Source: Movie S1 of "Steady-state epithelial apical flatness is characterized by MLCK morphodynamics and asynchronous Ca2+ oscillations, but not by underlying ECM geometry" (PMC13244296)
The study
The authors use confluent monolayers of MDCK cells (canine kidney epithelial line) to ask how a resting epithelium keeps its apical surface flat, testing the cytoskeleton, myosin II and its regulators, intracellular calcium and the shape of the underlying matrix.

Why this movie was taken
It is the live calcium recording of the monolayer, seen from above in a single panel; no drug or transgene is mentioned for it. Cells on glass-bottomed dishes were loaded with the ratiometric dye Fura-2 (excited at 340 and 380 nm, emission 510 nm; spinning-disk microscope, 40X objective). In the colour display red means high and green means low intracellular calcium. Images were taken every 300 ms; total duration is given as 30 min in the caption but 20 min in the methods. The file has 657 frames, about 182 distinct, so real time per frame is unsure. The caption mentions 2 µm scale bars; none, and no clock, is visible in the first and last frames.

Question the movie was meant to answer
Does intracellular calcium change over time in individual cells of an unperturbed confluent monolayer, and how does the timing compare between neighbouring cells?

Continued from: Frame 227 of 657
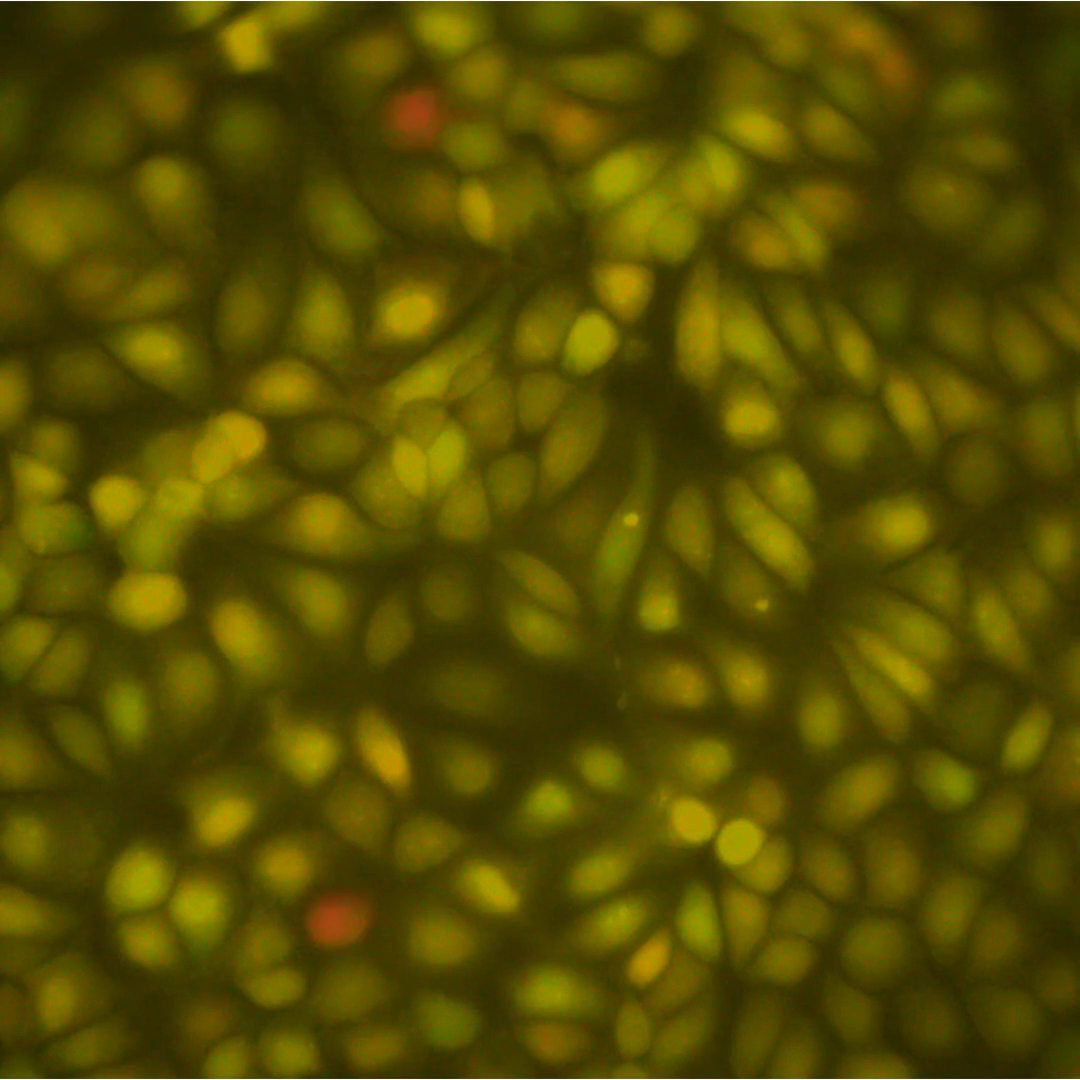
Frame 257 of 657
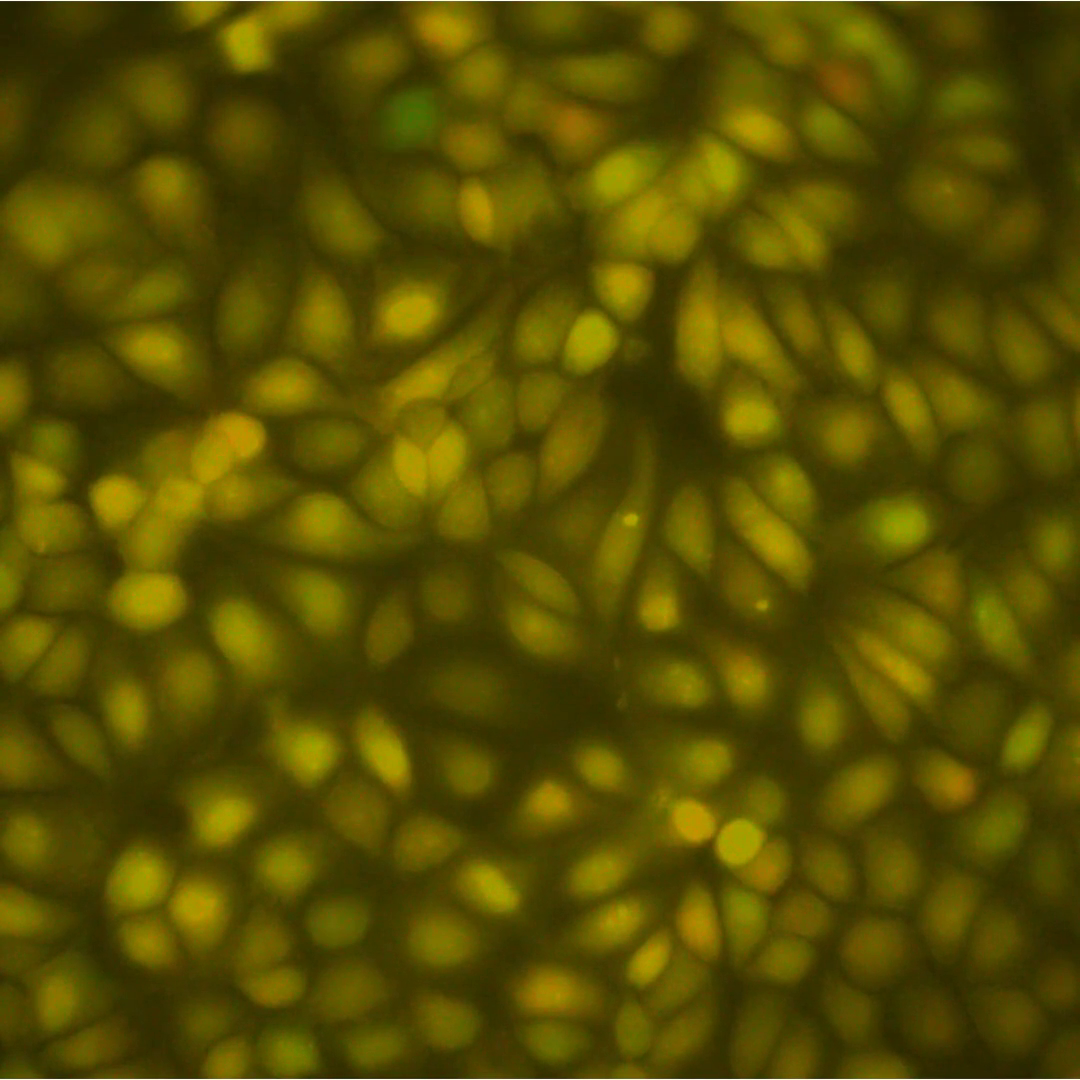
Both very high cells have cleared their calcium, and both overshot to low, though by different routes. The lower-left cell fell straight to low and has begun recovering. The cell near the upper edge first dropped to slightly above intermediate and only then went low. Earlier large transients also ended low or slightly below intermediate, so an undershoot may be a common feature. In other cells, calmodulin keeps plasma-membrane pumps active for a while after a rise, which could drain calcium below rest; here that is a guess.

Some cells around the lower-left one fell with it, but another nearby rose, so no shared signal is evident. Near the upper right corner, high calcium appeared in one elongated cell, then in a cell to its right as it went low, then in one on its left. This might be a weak local relay, or chance.

Outlines remain fixed, and the changes again fall at two sampling steps.

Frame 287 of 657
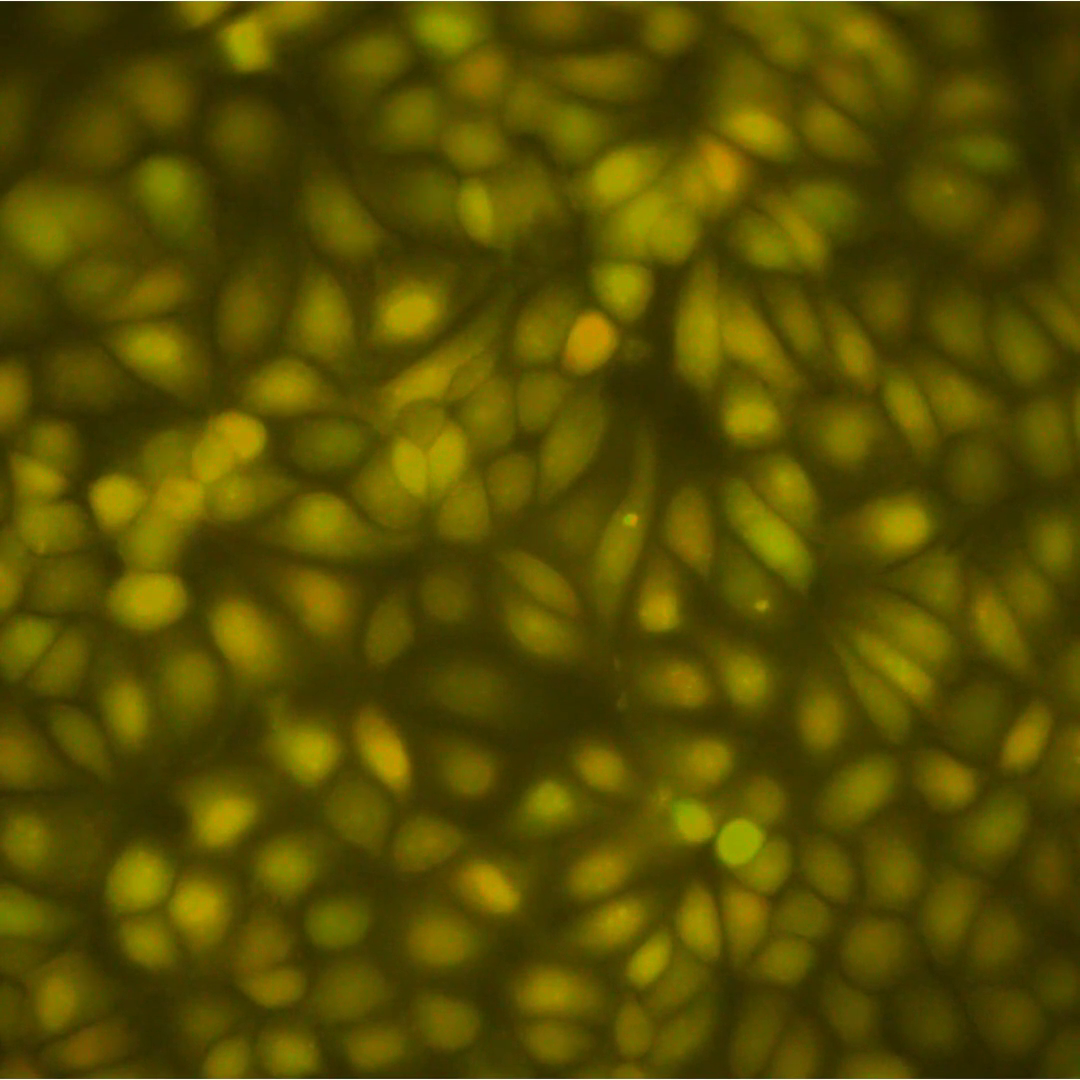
Calcium keeps shifting cell by cell, but no cell reaches the very high levels seen earlier, so strong transients are occasional peaks on top of frequent smaller fluctuations. A rounded cell beside the dim central area rose to high calcium and returned to intermediate. Across that area, another small cell rose as well, then fell to slightly low just as the rounded cell next to it went high. That order would fit a weak gap-junction or ATP relay, but with so many cells switching, chance remains likely.

The strongly low cell near the upper edge stayed low for one step, then recovered to intermediate, so its undershoot was reversible. Probably leak and entry refilled the cytosol as pumping slowed. The lower rounded pair fell low together, having opposed each other before, so their timing relation is not fixed.

Outlines barely changed, giving no sign of a large contraction. Changes again occur at two sampling steps, leaving finer order unresolved.

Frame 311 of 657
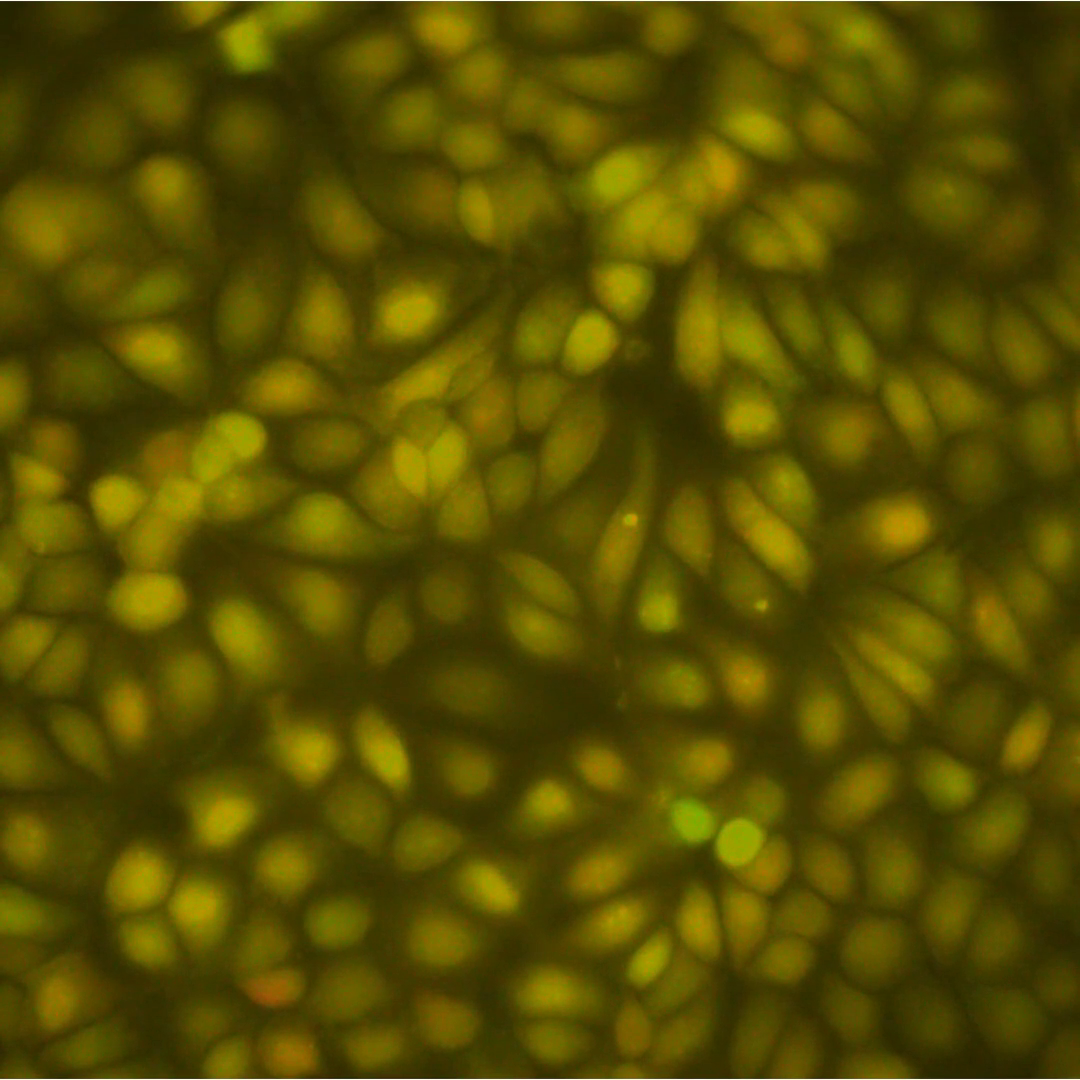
Calcium in many cells returned toward mid-level or crossed it in a single step, as expected if pumps and leaks keep pulling each cell back to a set point. The rounded cell beside the dim central area fell from high to slightly below intermediate, while its small neighbour moved up only a little, from slightly low toward mid-level. So small a counter-movement is weak evidence for an exchange between them, and two independently fluctuating cells could produce it.

Nearby, an elongated cell went from low to slightly high. Two adjoining cells in the upper left rose together, two touching cells in the left cluster fell together as one beside them rose, and a small cell near the lower edge became clearly high without its neighbours following. The lower rounded pair stayed low, one falling further, so some low states outlast a step.

With no intermediate stages recorded, simultaneous changes cannot establish which cell led. Outlines stayed fixed, so nothing suggests a large contraction.

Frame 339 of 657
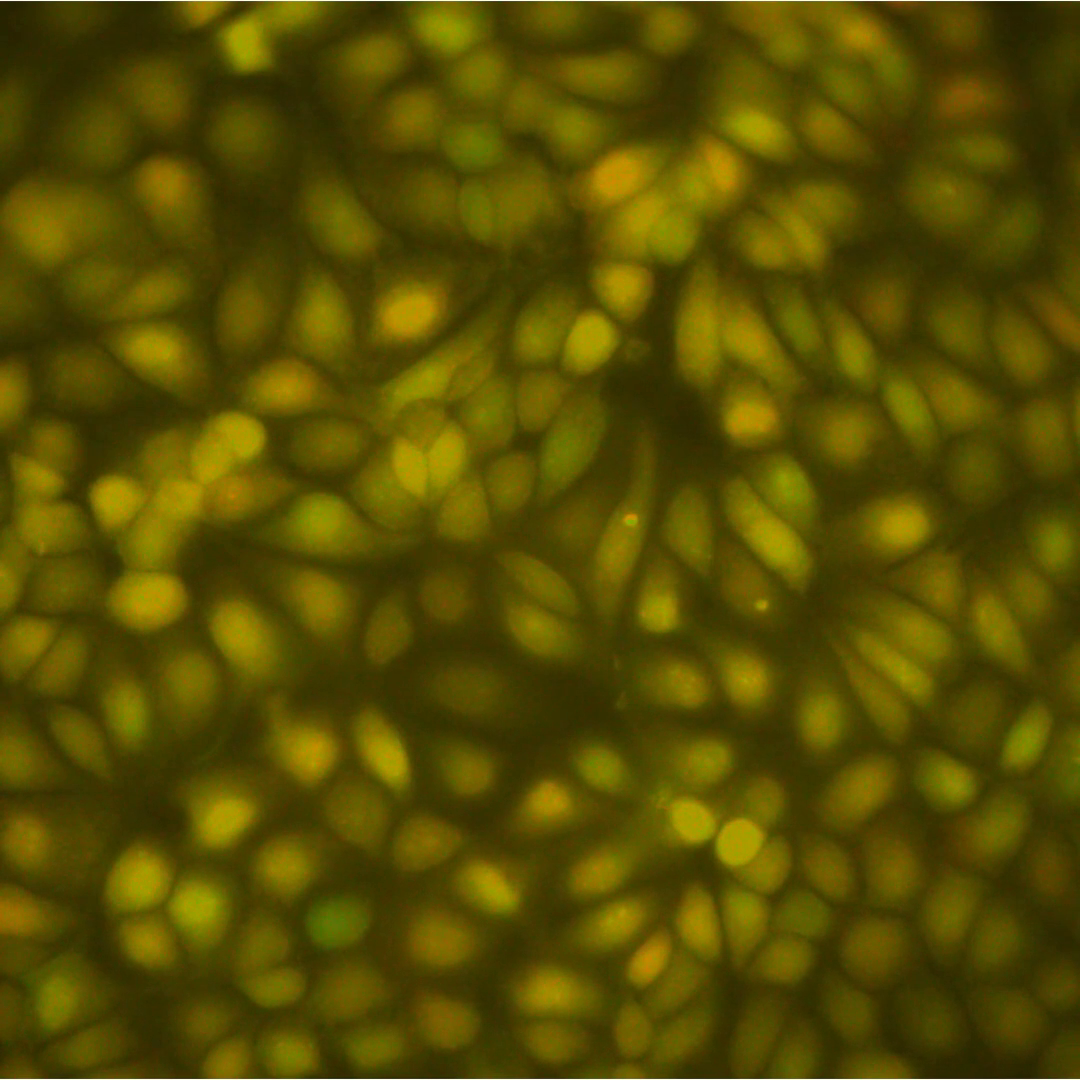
Strong calcium transients have returned after a lull: the small oval cell in the upper middle of the monolayer jumped from intermediate to almost twice its usual displayed ratio, then fell to low. The cell just above it, toward the upper edge, rose moderately and fell to low with it, the clearest case so far of a neighbour matching a strong transient. A little messenger may have passed through gap junctions, but other cells around it stayed near intermediate, so chance remains possible and no wave formed.

The large fall again ended low, supporting a pump-driven undershoot. The oval cell's whole dye signal also dropped, by roughly a quarter, at the peak and just after. Its outline held, so this might be thinning or dilution of its cytoplasm rather than a contraction seen from above; it could also come from how the two dye images are combined.

A cell near the upper right corner did the reverse, dropping very low and then rising high. The rounded cell beside the dim area went high and returned, while in the cluster above one cell rose as another fell.

The lower rounded pair left its shared low state separately: one went high while the other stayed low, then both reached intermediate. Only two sampling steps carried these changes.

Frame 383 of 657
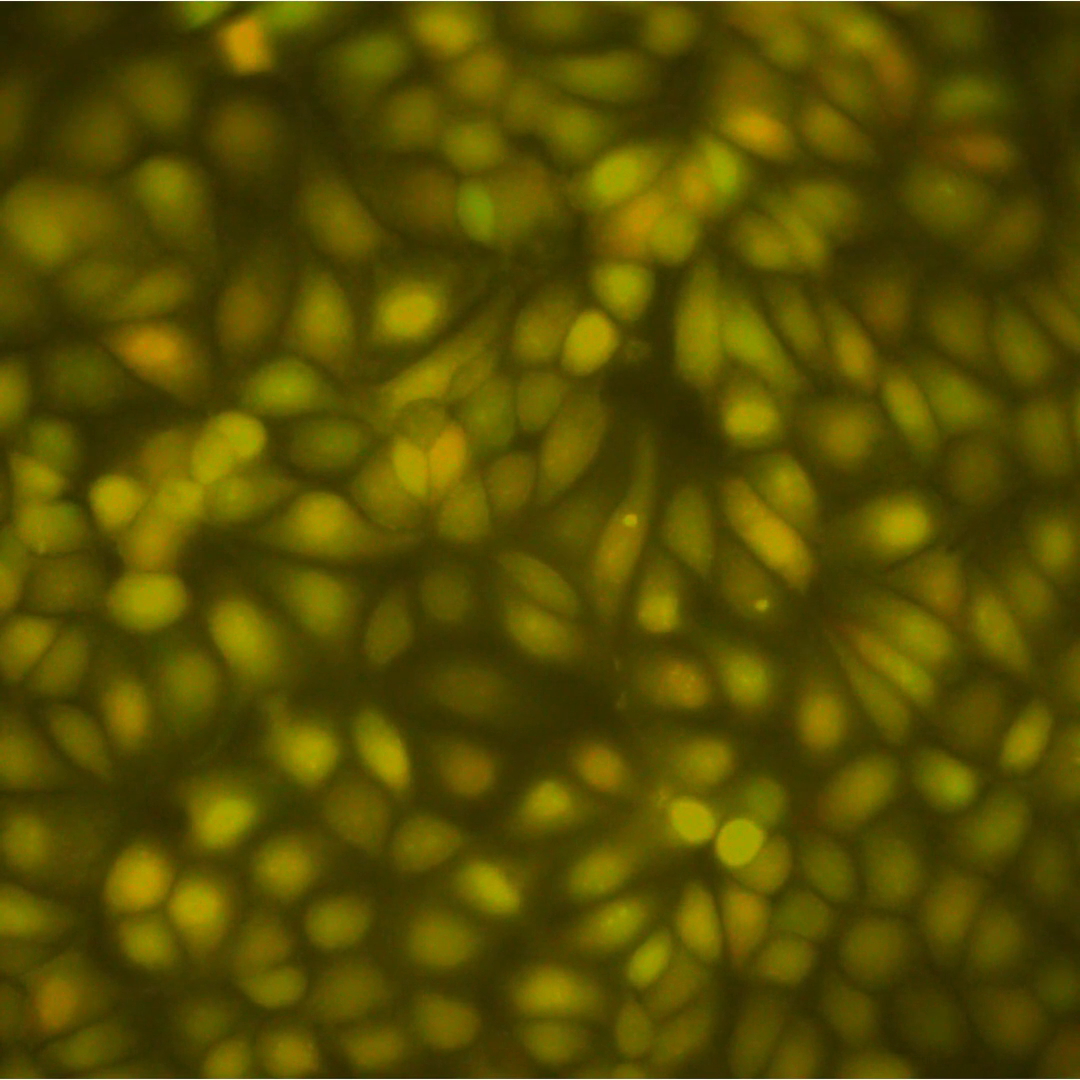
The oval cell in the upper middle has not simply reset after its strong transient. Its calcium sank from slightly low to clearly low and stayed there through all three sampling steps, while its dimmed dye signal slowly brightened again. A low state that outlasts the transient by several samples is more than this cell's usual scatter. Pumps that remain active after a large load, or stores refilling from the cytosol, could hold it down; a change in cell thickness or dye signal might contribute.

The dim cell in the lower left climbed from very low to intermediate in stages, but with so many cells varying from sample to sample, such a run is expected somewhere by chance. The cell at the upper edge went low, high, low and high again, which could be repeated store release, though sparse sampling could miss the cycles between.

Neighbours remain uncoupled in most places. In the central touching pair, one cell fell low and then went high while its partner hardly moved. In the upper cluster, two high cells fell stepwise as cells between them rose. One lower rounded cell rose and cleared without its partner. No cell reached the very high level, and outlines held, so no large contraction is evident.

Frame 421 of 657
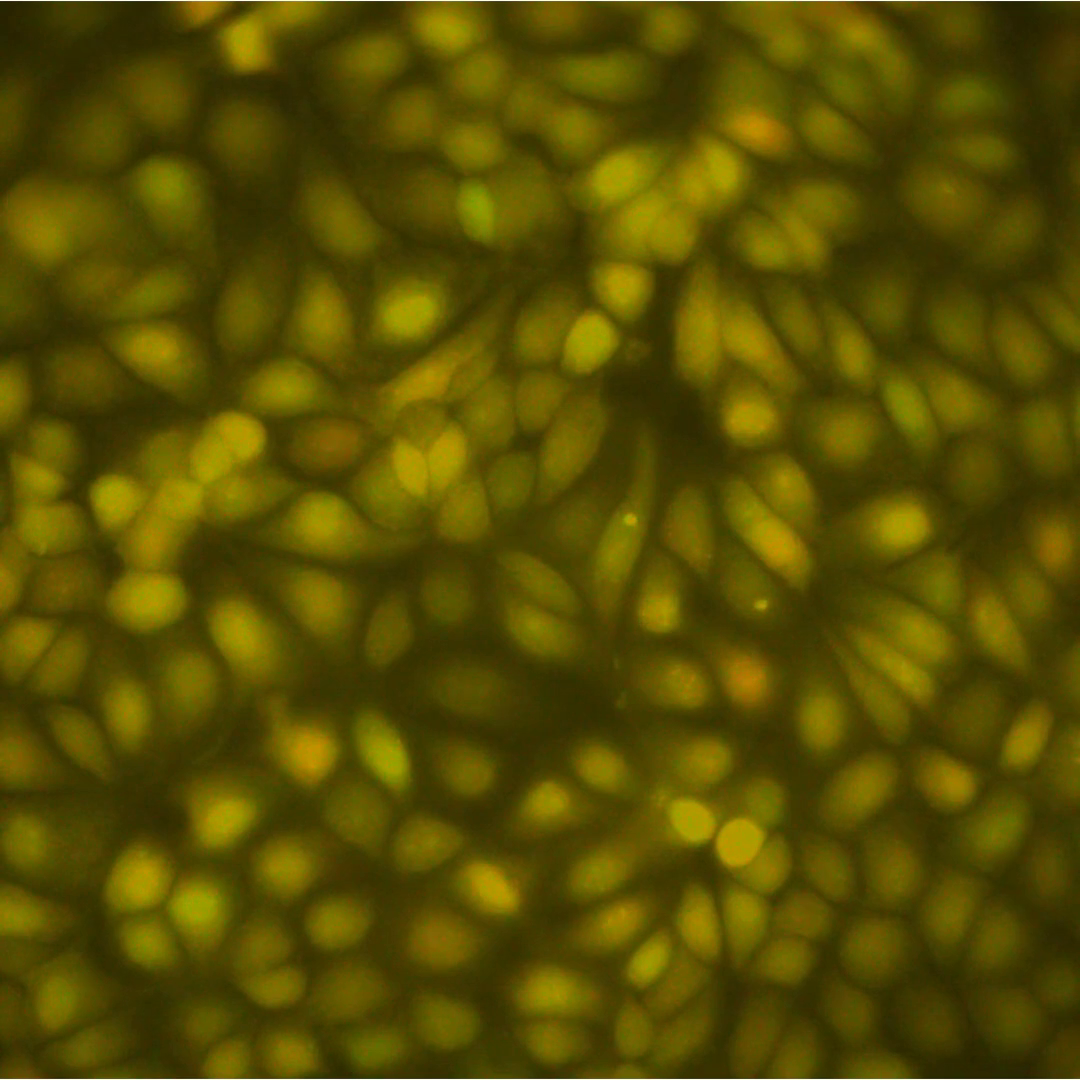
The monolayer's cells keep pulling calcium back toward mid-level after each excursion, and for most of them one sample does not predict the next. A cell just above the left cluster swung from low to high and then settled at intermediate, whereas the dim spread cell below it climbed in stages from slightly low to high. The staged climb need not be a slower process: a few such runs are expected among so many cells that change independently from image to image. The calcium changes themselves are therefore probably shorter than the sampling interval.

In the central touching pair, the high cell overshot to low before recovering, again with its partner nearly steady. Two neighbouring cells below the central region exchanged levels: one was high while the other was slightly low, then they swapped. The lower rounded pair instead rose together, and one then eased back. Such mixed timing still gives no sign of a fixed coupling.

In the upper cluster, high and low cells converged on intermediate, and the upper-edge cell cleared its high level. No cell reached very high calcium, and outlines held. Changes fell at three sampling steps, so order within each is unresolved.

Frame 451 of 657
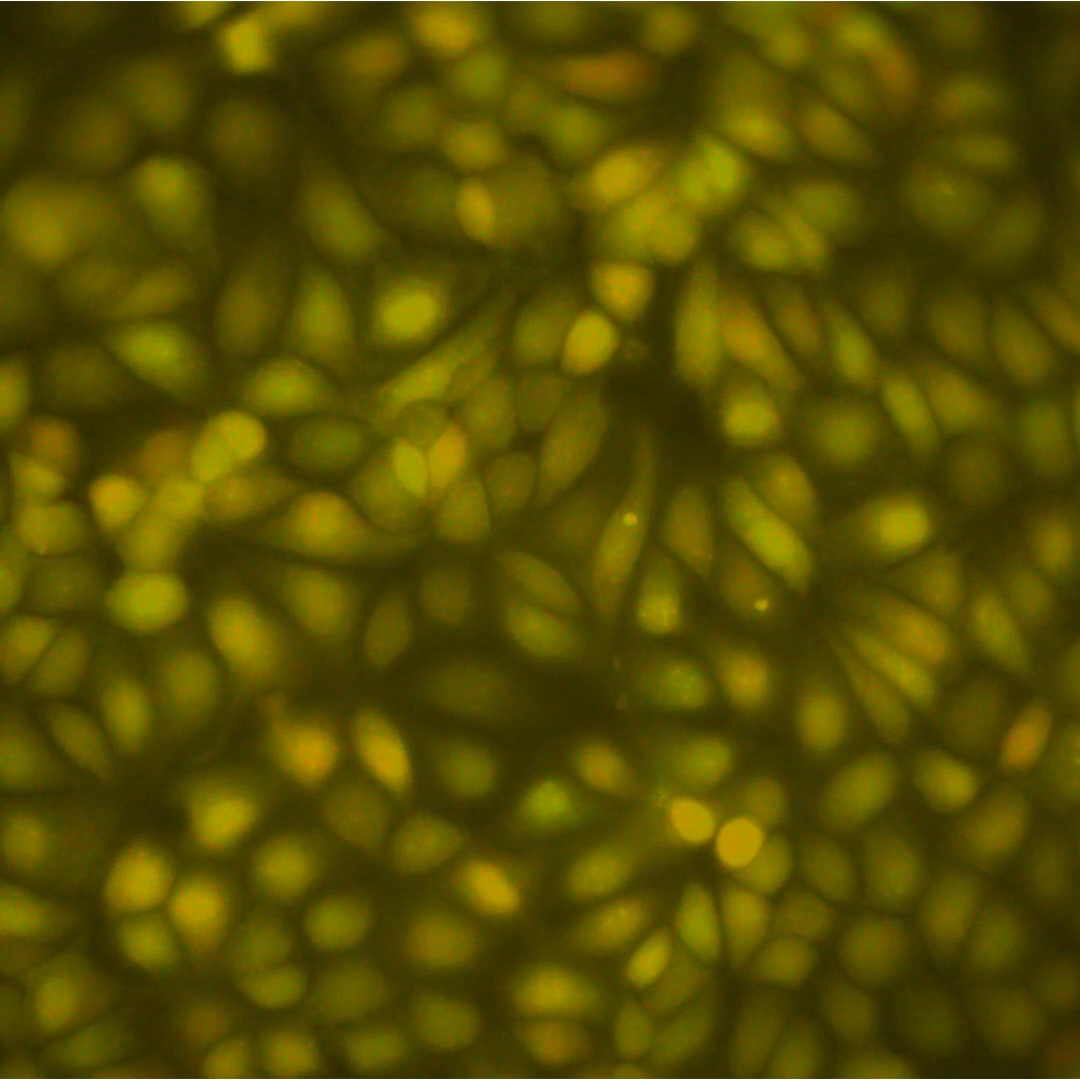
A small central cell has fired a strong calcium transient for the second time: its displayed ratio jumped to about 1.4 times its usual level and was back near intermediate one sample later. The same cell produced one of the earlier strong rises and kept its place and outline in between, so a transient neither marks a dying cell nor prevents another. Refilled stores releasing again, or membrane channels reopening, would fit. Its whole dye signal dimmed as calcium cleared. An elongated neighbour fell as it rose, and the others mostly held, so no wave spread.

The small oval cell in the upper middle, persistently low before, rose slightly above mid-level and stayed there at the next sample, so its low state was not a fixed defect in dye or cell. An elongated cell below the central region climbed in two stages from low to raised, which independent fluctuation could also give. The central touching pair stayed matched, then split, one low and one higher. Of two neighbours farther down, one fell and recovered as the other fell; such alternation could be weak coupling or chance.

Outlines held, and changes fell at two sampling steps.

